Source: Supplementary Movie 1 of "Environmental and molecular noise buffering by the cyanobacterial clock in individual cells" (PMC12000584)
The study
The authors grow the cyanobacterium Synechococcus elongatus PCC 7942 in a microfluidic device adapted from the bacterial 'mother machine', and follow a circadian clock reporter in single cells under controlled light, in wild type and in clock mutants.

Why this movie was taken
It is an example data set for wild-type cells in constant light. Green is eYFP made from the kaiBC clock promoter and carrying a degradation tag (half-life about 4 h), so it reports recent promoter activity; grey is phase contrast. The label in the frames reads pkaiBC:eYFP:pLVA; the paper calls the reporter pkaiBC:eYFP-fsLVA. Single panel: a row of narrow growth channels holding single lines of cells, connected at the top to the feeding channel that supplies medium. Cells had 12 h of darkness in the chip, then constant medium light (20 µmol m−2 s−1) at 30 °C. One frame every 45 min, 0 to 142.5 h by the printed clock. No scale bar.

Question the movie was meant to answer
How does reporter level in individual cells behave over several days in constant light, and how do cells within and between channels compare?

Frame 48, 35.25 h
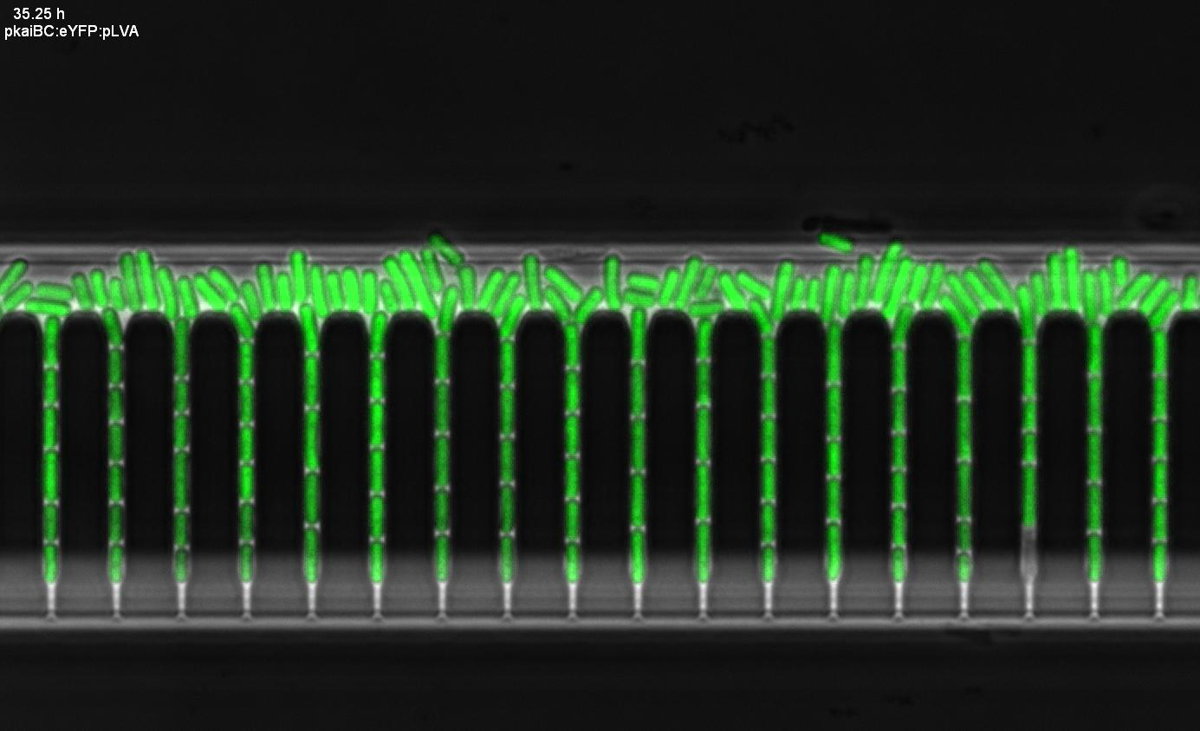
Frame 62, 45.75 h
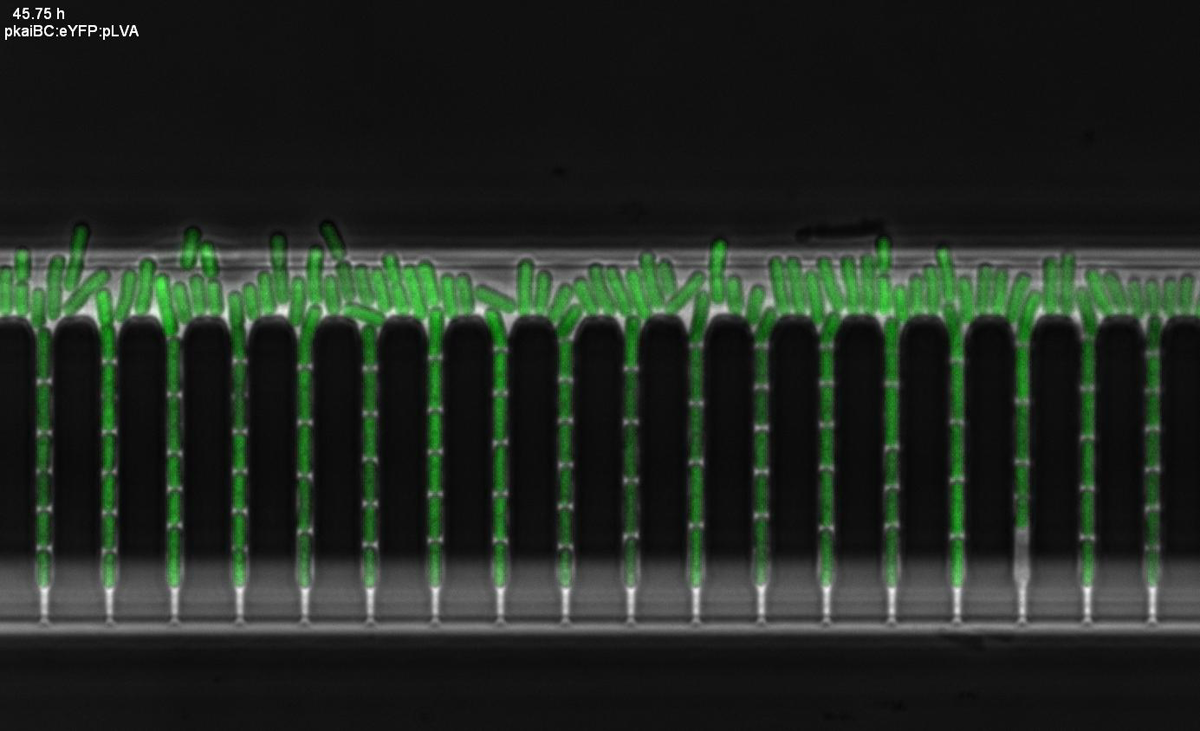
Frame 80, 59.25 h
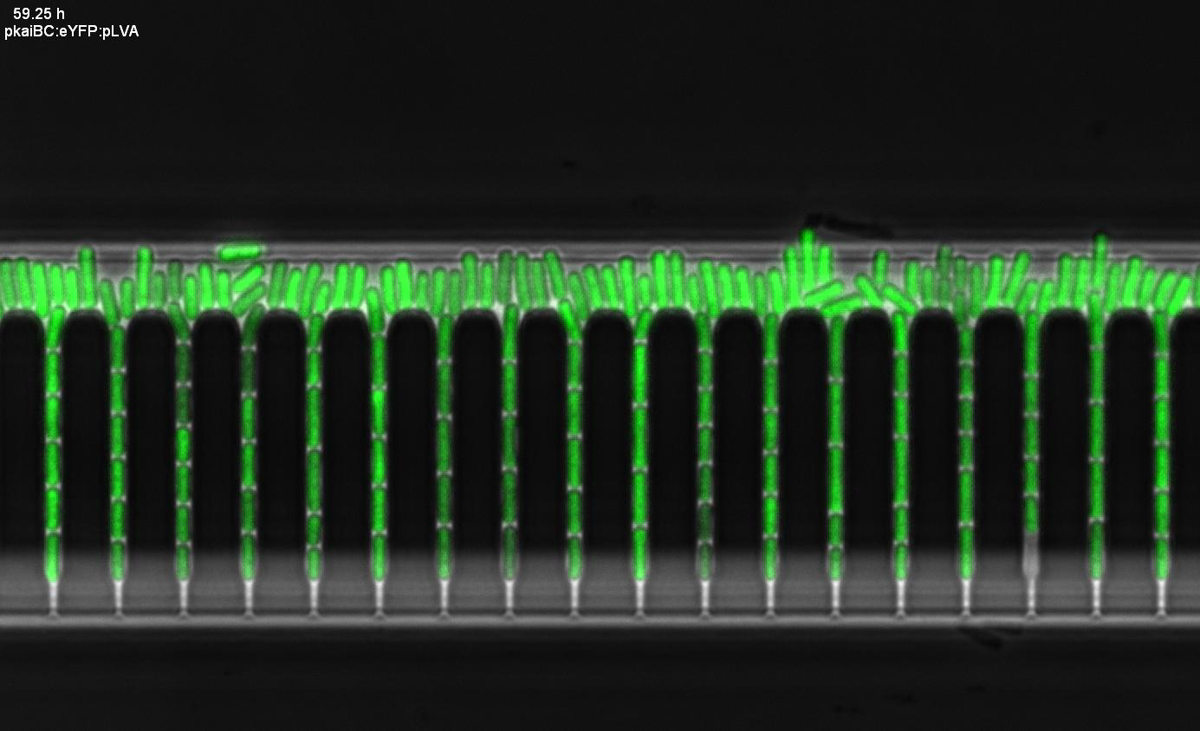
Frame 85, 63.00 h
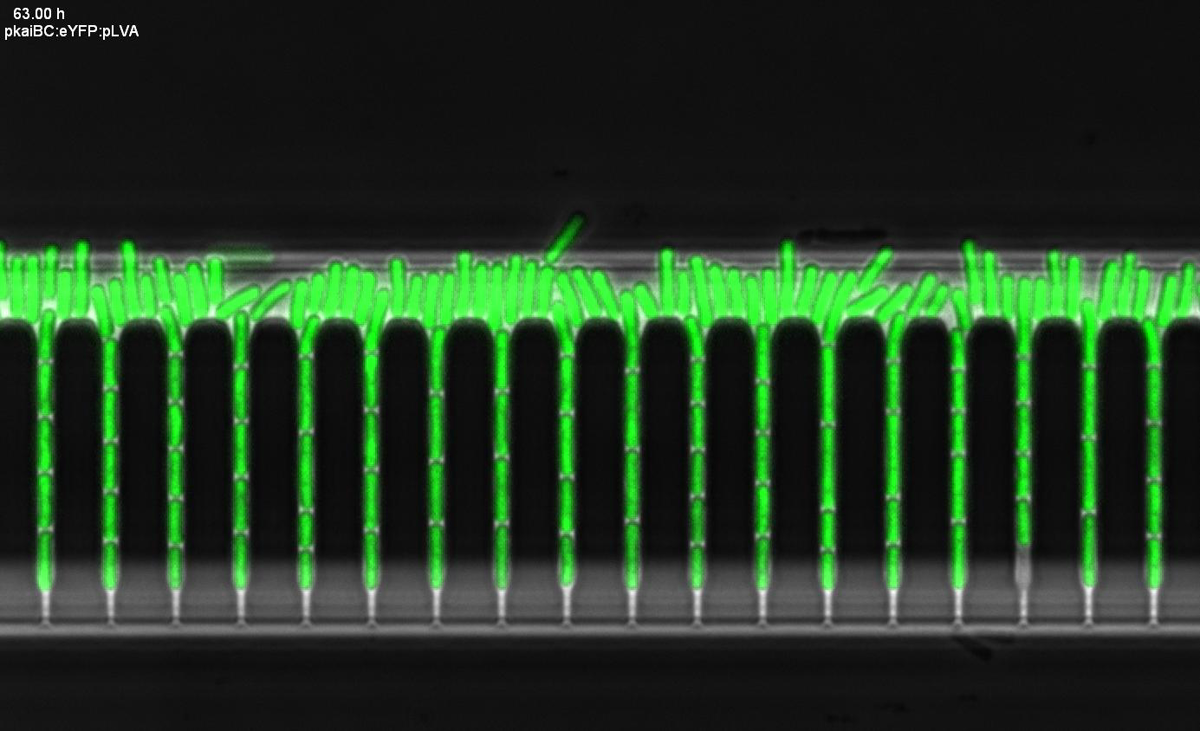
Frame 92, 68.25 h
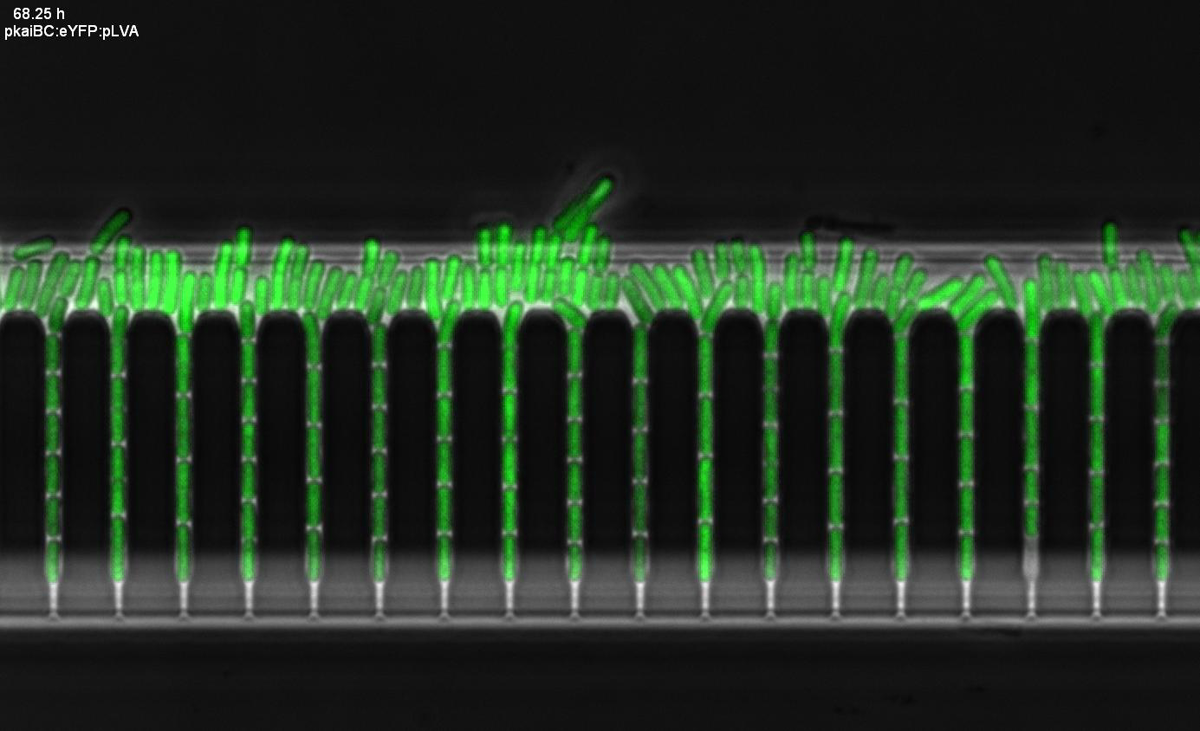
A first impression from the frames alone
The basal cells' phase may foretell the line's later phase, because growth replaces the whole line with basal descendants. Seen: in the tenth line at 32.25 h the basal half appears brighter than the cells above, and this line is among the earliest risers at 57, 81, 105.75 and 129.75 h. In the eleventh line at 57 h cells near the base look darker than those above, and by 81-83.25 h the whole line is the latest, when the extreme lag has grown from about 3 h to nearly 5 h. Established: in a mother machine upper cells are expelled and the basal lineage founds the line. Inference: part of the apparent drift and jump of a line's phase could be lineage replacement, with a small clonal difference becoming the line's phase after one or two doublings, rather than all cells shifting together. This links within-line divergence to between-line divergence. It predicts that the seventh line, whose basal cells trail by almost 4 h at 132 h, would become late as a whole after the movie ends. The within-line differences at 32 and 57 h are small and read by eye from contact sheets.

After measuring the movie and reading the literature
Bottom cells' clock timing becomes the line's
In single-file lines of cyanobacteria in constant light, when the cells at the closed end run early or late against their line-mates, the upper cells usually match them one day later, because descendants of the one or two end cells have replaced the rest of the line and kept the inherited timing.

Three tests are missing: a second constant-light movie, a second reporter, and any test of what makes a basal lineage step. The claim covers 17 lines in one movie.

Each line is a family tree with one exit: cells leave at the top and only the cell at the closed end stays. Line material doubles in about 11.3 h. Traced back one circadian cycle, 449 of 533 matched cells descend from the basal cell and the other 84 from its neighbour. If phase is inherited, basal phase today should become line phase tomorrow.

Mostly it does. The reader's examples are real. In line 11 near 57 h the two basal cells were about 3 h late and the top three only 0.2-0.4 h; a cycle later all were 2.6-3.5 h late. Line 10 does the same early. Where base and upper cells differed by at least 1 h on the rise, upper cells ended closer to the former basal phase in 13 of 15 line-cycles; on the fall in 7 of 10, which alone is not significant. Over all 85 line-cycles, where most differences are small, it is 53. Regression gives the base 0.78 and upper cells 0.03. Shuffled controls never reach the observed value and reversed time gives zero.

A shared environment could also move a line together. But half a cycle later a cell's timing within its line follows its own ancestor and not the cell formerly in its position. Late rises are followed by late falls, which a brightness artefact would not give.

Line 7, predicted to become late after the movie, is already the brightest of 17 in the last falling frames, top and bottom. That is one case.

Some results cut against a simple picture. On falls, basal cells also moved toward upper ones in 8 of 10 cases, so influence is clearly one-way only on rises. Pair differences grow with time since common ancestor but dip at 18-24 h. In the light-dark movie prediction is weaker but not absent; daily resetting is the likely reason, though sampling is coarser.

The source paper reports both ingredients: phase inheritance at division and growing phase variance in constant light. The consequence along a line was not found in what I read, and one-exit replacement is known from population models. It is a clean, expected result: line-mates are not independent clocks. Seen: prediction, ancestry, bounded within-line spread. Untested: whether the step lies in the Kai clock or its output, and its cause.

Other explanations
1. Whole line shifted together by its channel environment (under 0.07 as main cause): predicts equal power for upper cells and no ancestor effect inside a line; neither is seen. Neighbouring lines do not covary positively (r -0.30, -0.22, 0.01). A minor share is not excluded.
2. Positional gradient at the closed end (under 0.05): a mean gradient exists and was removed; position adds 0-0.1 once ancestor is included.
3. Gain or saturation (under 0.03): would shift rise and fall oppositely; they agree (r 0.82) and midpoint phase gives 0.83.
4. Regression to the mean (under 0.05 as main cause): permuted and reversed controls exclude it for the upper cells on rises; it may contribute to basal cells moving toward upper ones on falls.
5. Inherited reporter-output delay instead of core-clock phase (about 0.1): untested. Line 11 staying late for several cycles mildly favours clock phase.
6. Lasting clonal periods instead of random steps: successive basal steps uncorrelated (r -0.07, n = 68), against it.

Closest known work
Nearest: PMC12000584 (source, opened): phase inherited at division and phase variance growing in constant light. Left as new: the multi-generation consequence along a line, with basal phase predicting upper-cell phase a cycle later.
PMC10718426 (opened by keyword): cites modelling of a one-exit, mother-machine geometry where all cells become progeny of the closed-end founder. Same replacement; no clock.
PMC6070526 (opened by keyword): S. elongatus clock timing errors; notes lineages in a microcolony share ancestry and counts unique intervals. Same caveat; no phase spread along a line.
PMC5199125 (opened by keyword): single-lineage clock-output traces, discards data sisters share. Same caveat.
PMC6275512, PMC5310064 (abstract openings only): size control and division timing; different question.
The source's refs 16 and 34 on phase inheritance and synchrony were not opened; PMC1855409, tried from memory as a related paper, is not in the open collection. They may contain more of this.

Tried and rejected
Rejected as main cause: shared-channel shift, position, gain, neighbour coupling, regression to the mean. Not upheld: a strictly one-way influence on falls; a permanent basal phase (line 8's base +2.8 h near 57 h, then +0.4 and -0.4 h near 130 h).
A crude two-bin method without cell segmentation agrees on the main movie (basal 0.90-0.94, upper -0.07 to 0.03, n = 85). In movie 2 it gives weak prediction on rises (basal-to-next-upper r 0.22-0.34, n = 47-49; joint basal 0.23-0.34) and moderate on falls (joint basal 0.52-0.53, n = 33), with base-line SD not growing steadily. Change correlations there remain 0.53-0.67, so the effect is reduced and not absent; hourly and 4-hourly sampling and line gain limit this test.

